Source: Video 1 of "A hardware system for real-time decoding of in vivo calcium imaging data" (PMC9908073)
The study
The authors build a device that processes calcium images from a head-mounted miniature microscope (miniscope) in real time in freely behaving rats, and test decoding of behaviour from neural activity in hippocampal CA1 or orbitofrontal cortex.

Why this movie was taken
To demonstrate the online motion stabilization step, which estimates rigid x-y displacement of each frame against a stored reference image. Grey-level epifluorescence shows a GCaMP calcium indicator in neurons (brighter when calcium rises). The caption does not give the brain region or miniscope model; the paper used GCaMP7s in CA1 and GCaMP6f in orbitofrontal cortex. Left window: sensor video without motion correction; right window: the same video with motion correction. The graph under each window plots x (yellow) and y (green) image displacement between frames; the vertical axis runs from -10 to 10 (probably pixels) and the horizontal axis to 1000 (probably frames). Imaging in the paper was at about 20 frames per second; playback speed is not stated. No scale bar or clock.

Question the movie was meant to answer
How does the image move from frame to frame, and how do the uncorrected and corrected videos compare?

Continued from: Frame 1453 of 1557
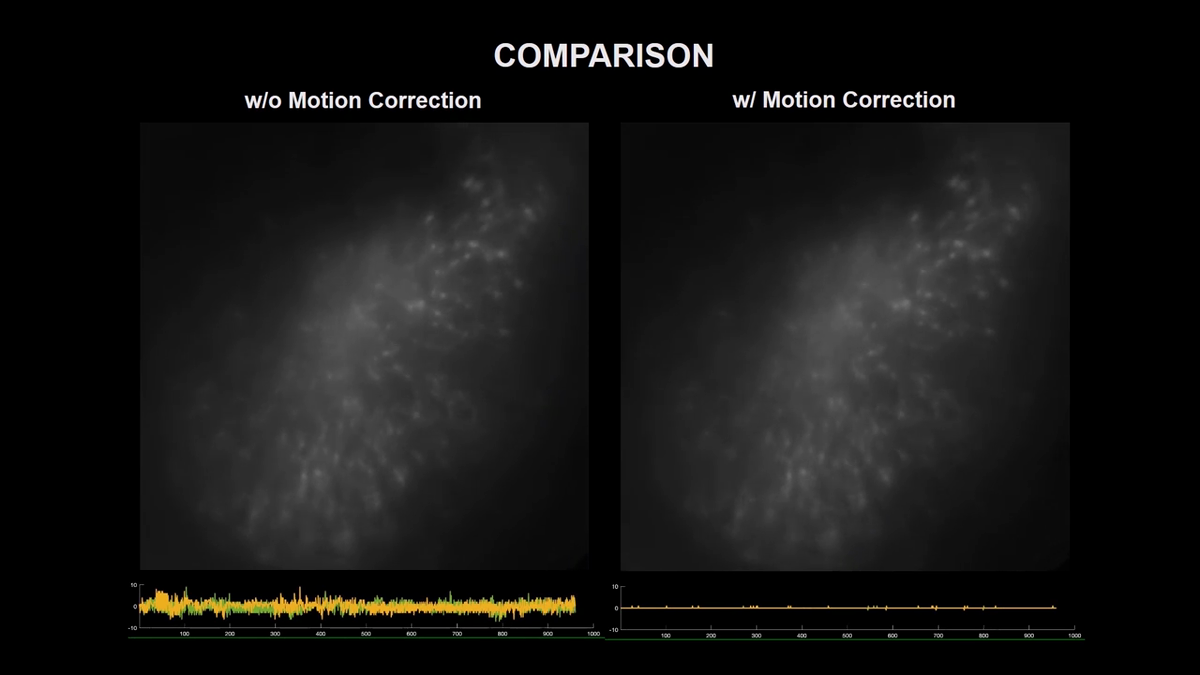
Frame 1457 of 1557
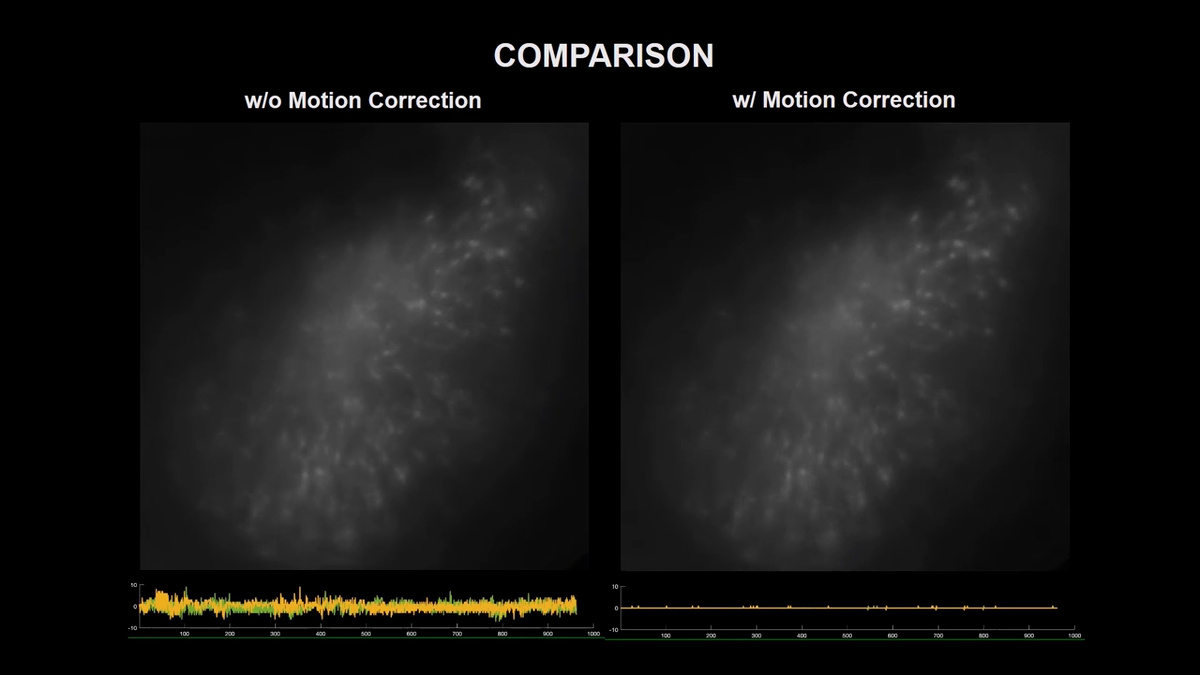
The neurons hold essentially the same calcium pattern, as expected over about two plotted points (roughly 0.1 second at one point per sensor frame). The compact patch on the mid-band side of the scattered end, which probably gained calcium in the last note, stays bright in both windows, and its neighbours and the softer dense-end cells keep their relative brightness. GCaMP usually fades more slowly than this, so the persistence neither shows that the patch is still firing nor rules out a slight tilt; that still needs a decay to be seen.

In the uncorrected view, dense-end and mid-band somata appear to shift together by a very small amount, no more than the usual jitter, while their corrected counterparts stay put and the corrected trace remains flat. Nothing here points to a new head movement, a focus change or newly active cells.

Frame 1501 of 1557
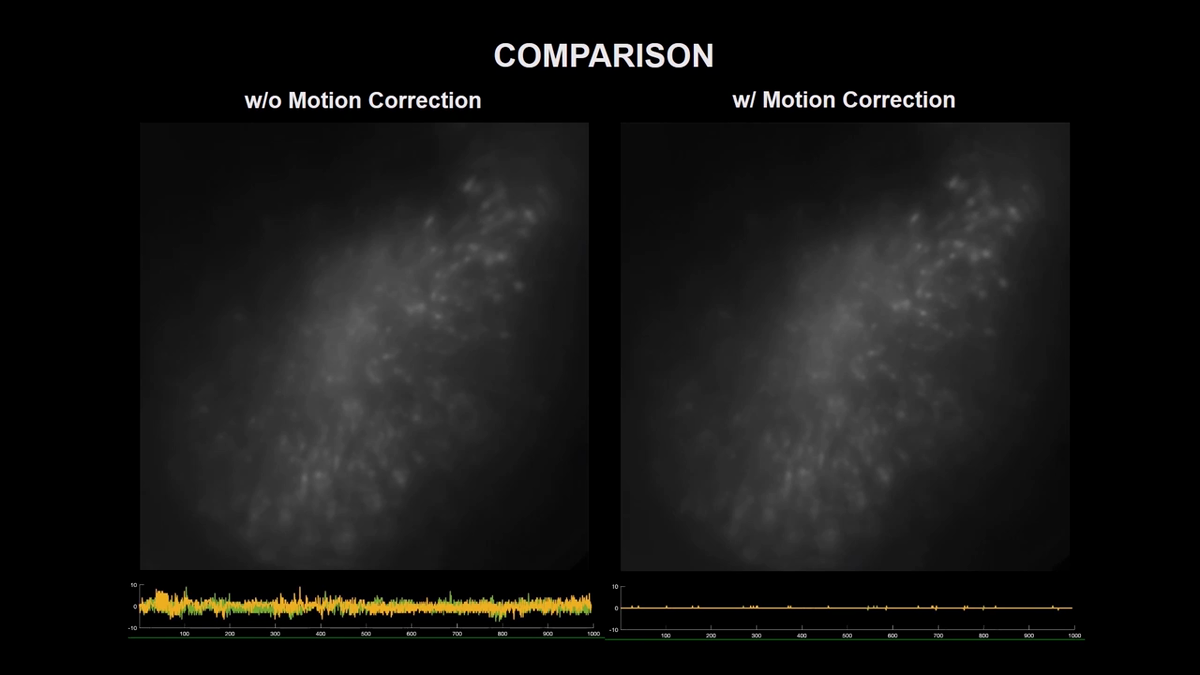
The scattered-end tissue flares once more, and then the view stops updating. Within about two plotted points (roughly 0.1 seconds at one point per sensor frame) the glow at the scattered end jumps by about 40%, the flank by about a fifth and the dense end by less than a tenth; over half of the field-wide rise is gone two points later and most within about seven. The same somata stay visible on top of it. The short time and the regional pattern fit a brief neuropil burst, a tilt or uneven illumination, as with the earlier flares. In other head-mounted one-photon recordings, movement and poor wire contact are known to change illumination (PMC9265215).

The compact patch on the mid-band side of the scattered end has lost only about a tenth of its contrast when the picture freezes in both windows, some 10 points into this interval. Its decay is therefore never seen, and firing in these cells remains probable rather than shown. The still picture afterwards says nothing about the neurons.

The uncorrected cells shift by about 1% of the window width before the freeze. The plot goes on alone for another 20 or so points, so its late jitter of 5 or 6, mostly in x, cannot be compared with any tissue movement.

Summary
These GCaMP-expressing neurons brighten when firing lets calcium in and fade as it is cleared. The soft brain tissue also moves under the head-mounted lens, and both processes change the signal at a given pixel. Uncorrected cells mostly jitter by less than 1% of the window width, with brief jumps and two slips of about 1.5% lasting most of a second (about frames 646–667 and 826–841).

The visible neurons changed repeatedly, as frames 129, 721, 941 and 1177 show. Local changes lasting seconds fit firing and clearance best: between frames 1245 and 1417 one dense-end soma doubled its contrast and eased over seconds, and by frame 941 a flank group had risen and held. Field-wide rises with a fast start and slower fall, as near frames 268 and 1126, suit shared activity. Broader swaps, as by frame 545, may include tilt or depth changes. Some brief blurs, as near frames 753 and 1149, differed between windows and look more like encoding or display lag. The plot spans about 50 seconds at one point per sensor frame; the tissue image freezes about 20 points before the plot ends.

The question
The movie answers it partly. The uncorrected tissue jitters, jumps and slips as a nearly rigid sheet, while corrected cells move about four times less from frame to frame. Corrected plotted displacement stays near zero with tiny blips. Frame 825 shows this most directly: uncorrected neurons slip together toward the scattered end while their corrected counterparts stay almost in place. Rigid correction therefore keeps neurons near their assigned pixels.

The plotted excursions do not match the cells well in time: the early swings between about −2 and 7, and the spikes near points 100 and 350, have no clear counterpart in the tissue, and the two large slips leave little mark on the plot. The plot should be read as a measure of how much motion there is, not of when a cell moved. The movie does not show whether depth, tilt or non-rigid motion remains, because both windows share changes in focus and cell pattern. Head movement was never seen.

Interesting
1. Different neurons dominate at different times (frames 129, 721, 941, 1177). This could reflect changing ensembles or different depths entering focus. Sideways slips did not by themselves bring a new pattern: it hardly changed during the slip after frame 646. Simultaneous imaging of a calcium-insensitive red label, with head acceleration recorded, would separate the two: a depth shift should alter both channels.

2. A regional glow flared near frames 799, 1153 and 1459 with nearly the same footprint, strongest at the scattered end and weak at the dense end, over largely unchanged somata. It rose within about 0.1 second and lost much of its height within a few tenths. It could be a recurring neuropil burst, but the fall is fast for GCaMP (even jGCaMP7f took about 0.28 seconds to half-decay in one visual test, PMC10060165), so tilt or uneven illumination is at least as likely. Local field potential recording with a reference-wavelength channel would test this.

3. Neighbouring cells near the scattered end brightened as a compact patch by frame 1453, but the image froze before they decayed. They may share input, or blurred light from one active cell may spread across them. A calcium transient is plausible; local co-activity is only a guess. Two-photon imaging, or source extraction over many repeats, could test whether separate cells fire together.

